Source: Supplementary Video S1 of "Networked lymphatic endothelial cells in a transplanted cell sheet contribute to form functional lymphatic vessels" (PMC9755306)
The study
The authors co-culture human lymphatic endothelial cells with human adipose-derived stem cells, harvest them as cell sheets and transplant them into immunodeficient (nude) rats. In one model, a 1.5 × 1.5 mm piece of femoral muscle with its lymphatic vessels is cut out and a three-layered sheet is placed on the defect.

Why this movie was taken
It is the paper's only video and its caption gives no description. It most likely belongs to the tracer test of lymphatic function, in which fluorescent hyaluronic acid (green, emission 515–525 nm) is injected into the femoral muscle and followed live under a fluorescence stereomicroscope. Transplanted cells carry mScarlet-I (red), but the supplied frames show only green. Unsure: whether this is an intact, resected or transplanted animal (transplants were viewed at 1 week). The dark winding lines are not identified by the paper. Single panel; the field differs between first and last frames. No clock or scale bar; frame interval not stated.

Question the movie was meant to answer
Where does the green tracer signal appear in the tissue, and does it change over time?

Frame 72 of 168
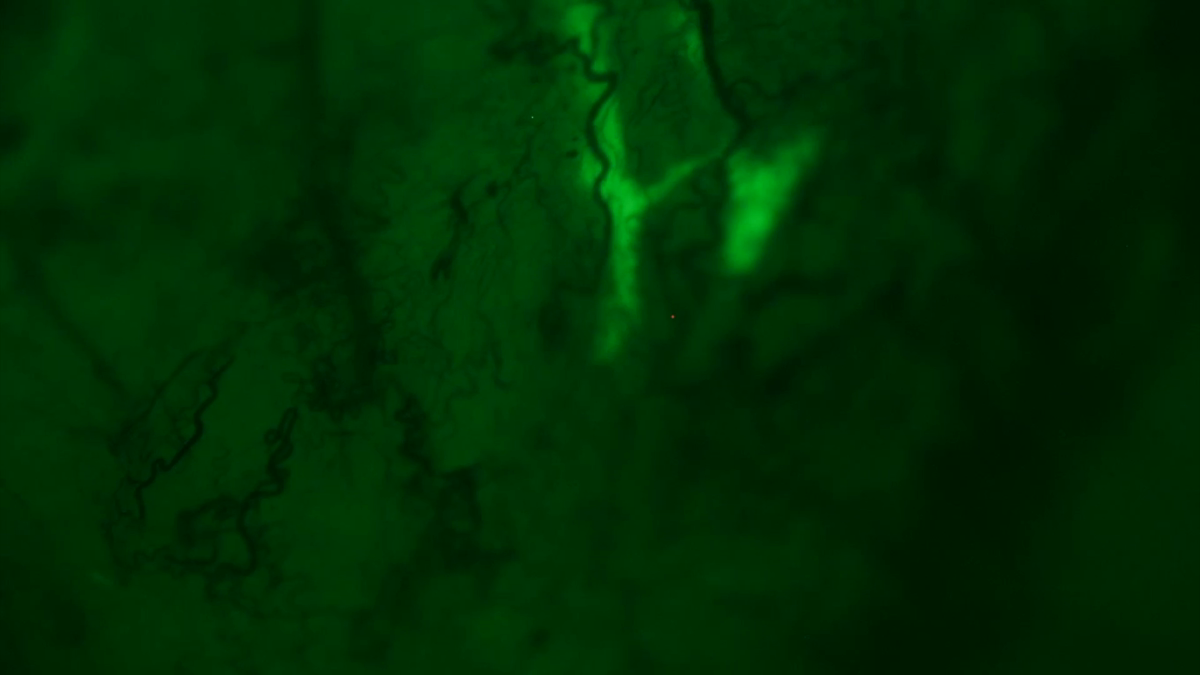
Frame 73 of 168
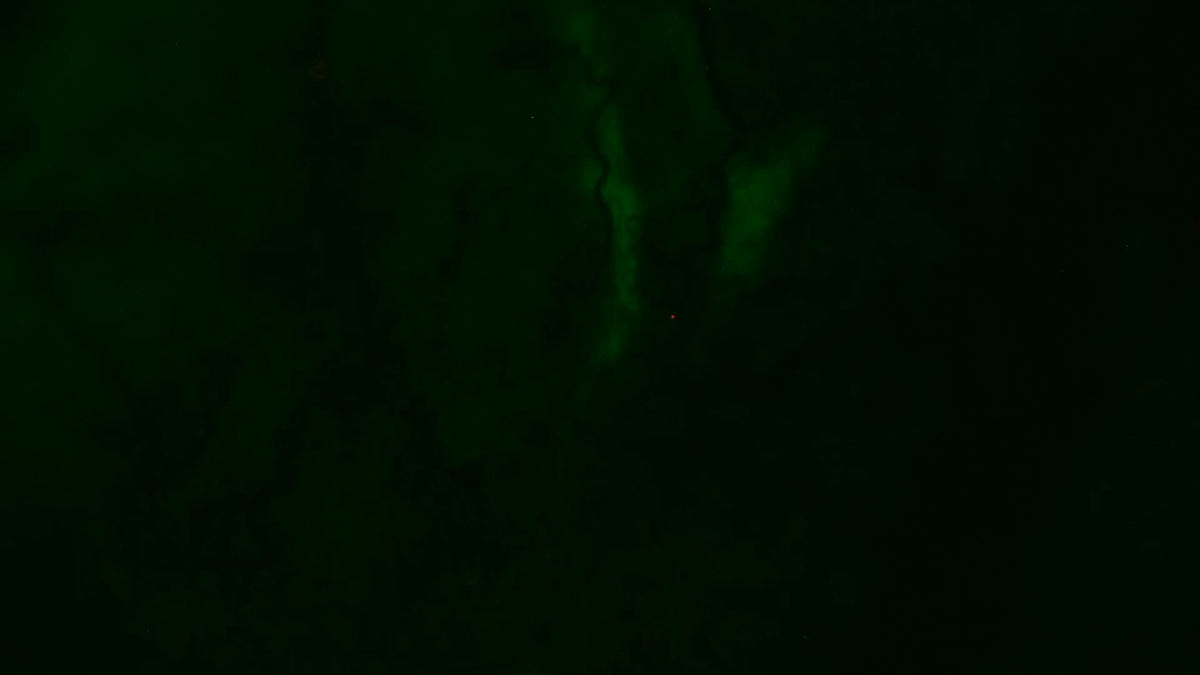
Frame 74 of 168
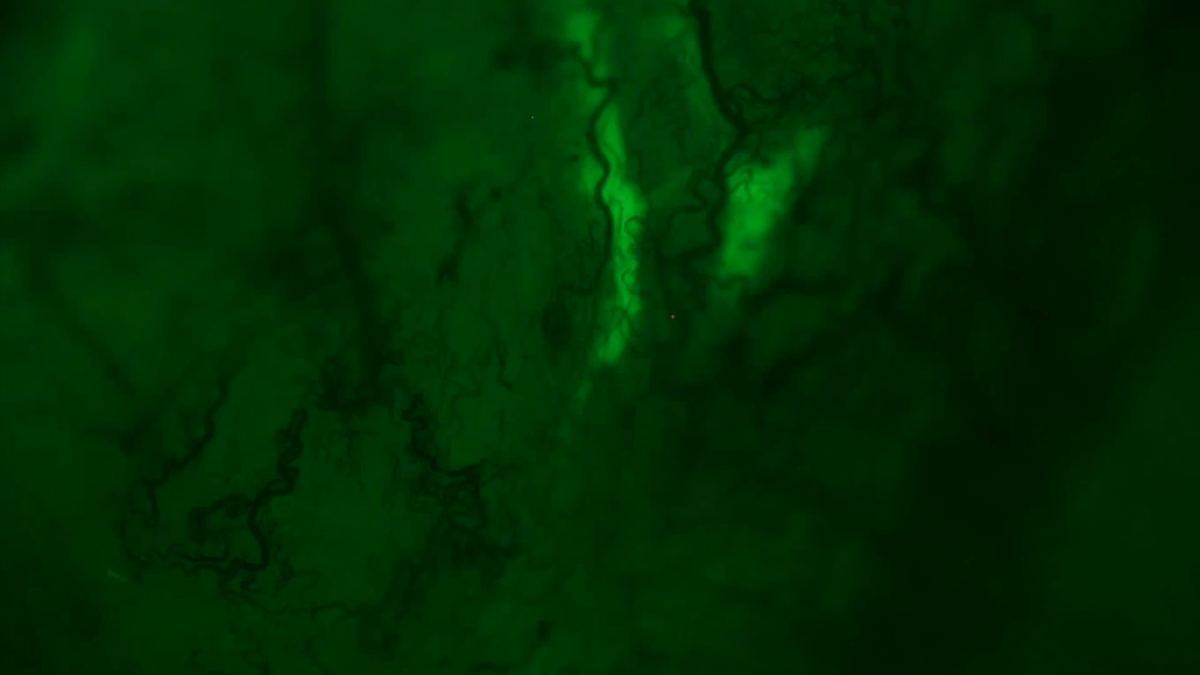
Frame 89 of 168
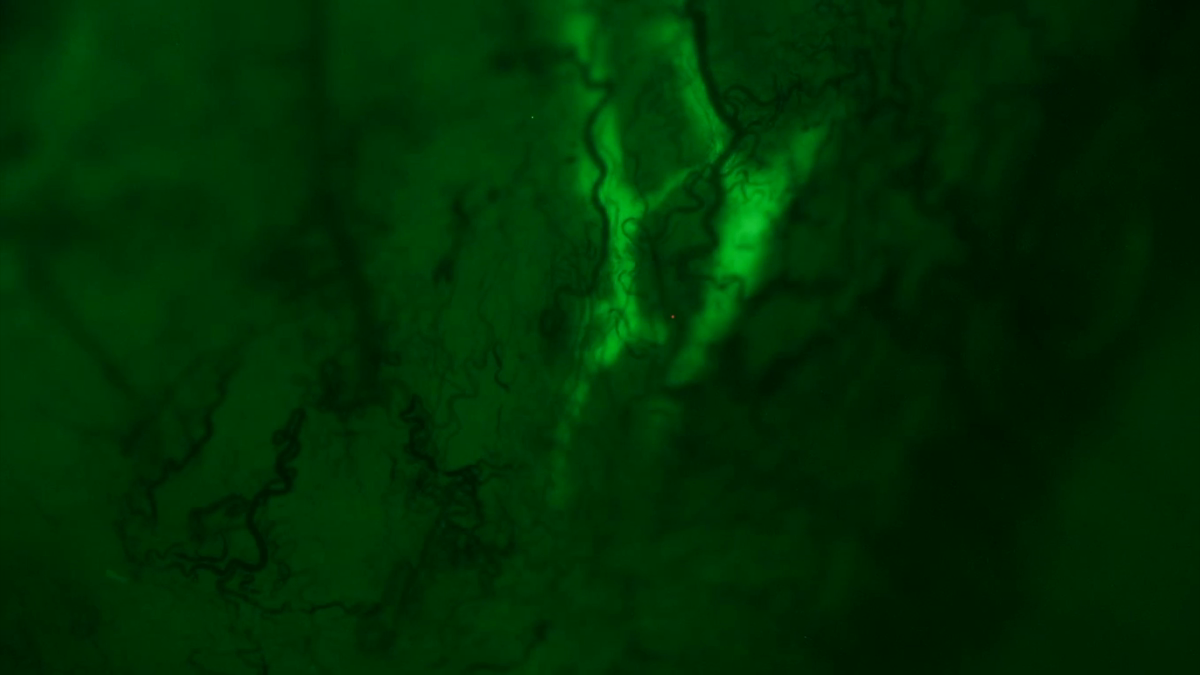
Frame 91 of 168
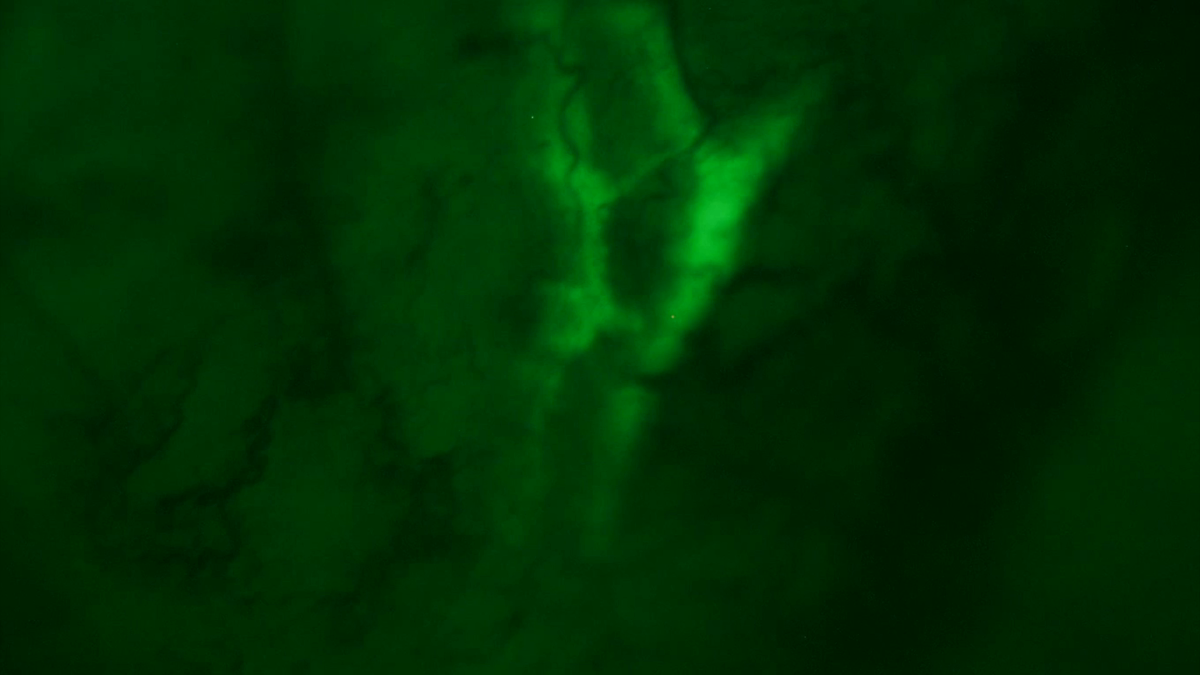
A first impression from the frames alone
A narrow cross-link loses most of its tracer, then refills from the fork while the straight limb and wedge stay filled. Seen: the limb is bright to frame 72, very faint at 74 and 78, and bright again by 83. The straight limb and wedge keep or gain tracer. The limb stays a thin line at every filling level, even in the deep-focus views at 91-102, while the routes it joins are broad. Inference: it may be a real small vessel or tight cleft that shares flow between two routes as their pressures change, possibly closing for a time. Frames 78 and 105 are both fairly sharp yet differ in limb brightness, so focus is a poor explanation. The loss spans the dark frame 73, so its speed is unknown.

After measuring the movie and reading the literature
A thin lymph cross-link empties, then refills once
In a rat thigh muscle injected with a glowing tracer, one thin channel linking two wider ones lost about two thirds of its glow and regained most of it, once, while the wider channels stayed largely lit.

The limits come first. This is 1 event in 1 limb of the paper's only movie, without a clock. The loss fell in a cut in the recording: dark frame 73 already shows the emptied limb in the framing of frame 74. Cause, pressure and speed cannot be tested here.

What is seen is solid. A thin limb joins two wide tracer-filled channels. After registration its background-subtracted signal drops to 0.37 of frame 72 (0.32-0.45 over 200 placements of the measuring line), doubles from 78 to 79 and reaches 0.88 by 83. The fork and straight limb change far less. Focus does not explain it well: blur strong enough to imitate the loss would erase superficial vessels, which are sharper at 74-78 than at 72. The measurement does detect true defocus at 96-102, where limb signal about halves and mostly returns on refocusing; that later dip, inside the reader's frame range, is not a second emptying.

Two parts of the first account need narrowing. The limb was not alone: its far-end node faded from frames 66-69 and the upper right-hand arm dipped with it. And the wedge also lost some signal, its near part falling from 448 to 373.

The legend calls this flow through host lymphatic vessels, and Fig. 6a, by eye the same late field turned 90 degrees, labels the neighbouring channels so. The limb lies outside that figure and is unstained, so calling it a lymphatic link is inference.

The order of events favours emptying toward the vessel and refilling from the fork. At 76 less tracer remains in the vessel half (0.33) than in the fork half (0.41); at 79 the fork half has regained more (0.72 against 0.55), while the lower arm and node are still dim. Stepwise lymph flow is therefore the best account, at about 60%. Against it, the lost tracer is not seen arriving in the wedge, although the straight limb's far end does brighten. Dilution by unlabelled lymph, or handling during the cut, remain open.

The idea that the link closes has no support: the limb dims without clear narrowing, though narrowing below resolution is possible. Shared flow is plausible, untested.

Packets of tracer moving unequally in parallel rat lymphatics are known, as are connections between hindlimb routes. The source text and figures read report arrival and disappearance of tracer, not refilling. What is left as new is one glimpse of a cross-link emptying and refilling: real, but modest.

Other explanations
1. Washout by unlabelled lymph or flow competition from the right arm, about 17%. For: the arm starts to fill (69) as the node fades, and width holds while brightness falls, as in dilution. Against: the arm's upper part dips with the limb.
2. Compression, wetting, handling or an injection pause in the cut, about 17%. For: cut, dark frame, focus shift, and falls in limb, upper arm and wedge coincide. Against: the node had begun to fade before the cut, and the limb refills at 79 with similar framing. Cannot be tested without raw footage.
3. Focus, about 3%. Frames 78 and 79 match on one sharpness measure but not on the loop; yet blur of sigma about 10 px is needed to imitate the loss, while superficial vessels at 74-78 are sharper than at 72.
4. Shading by a blood vessel, under 2%: the same dark loop is present, and sharper, when the limb is bright at 79-90.
5. Exposure or bleaching, under 2%: tissue shifts by about 5% or less.

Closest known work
NEAREST OPENED: PMC3744037 (passages): tracer passes as packets in two parallel collecting lymphatics of the rat tail, with different arrival times. Same: intermittent, unequal parallel flow. Left as new: one cross-link between two routes seen to empty and refill, once, beside a graft in the thigh.
PMC4785392 (passages): mouse collectors whose fluorescence and diameter change together with contraction; differs because it is clocked and a single vessel, and no clear width change was measured here.
PMC8668128 (passages): connections between rat hindlimb lymphatic systems, and detours after blockage; anatomy only.
PMC10350186 (passages): resected mouse collectors reconnect or reroute; no cycling link.
PMC9755306 (source, opened): Fig. 5k-m thin links fade first; no refill.
PMC4742072 (search abstract only): model of pumping coordination in branched networks.

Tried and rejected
Drift, exposure and blood-vessel shading and focus as the main cause at 74-78 were tested and rejected. A second cycle at 91-102 was rejected as focus. Frame 73 as an intermediate state was rejected. 'Only the limb dimmed' was rejected. Visible narrowing of the limb, as contraction or closure would predict, was looked for and not clearly found. Arrival of the limb's lost tracer in the wedge was looked for across the cut and not found. Six searches found no report of such a link; they cover titles and abstracts only.

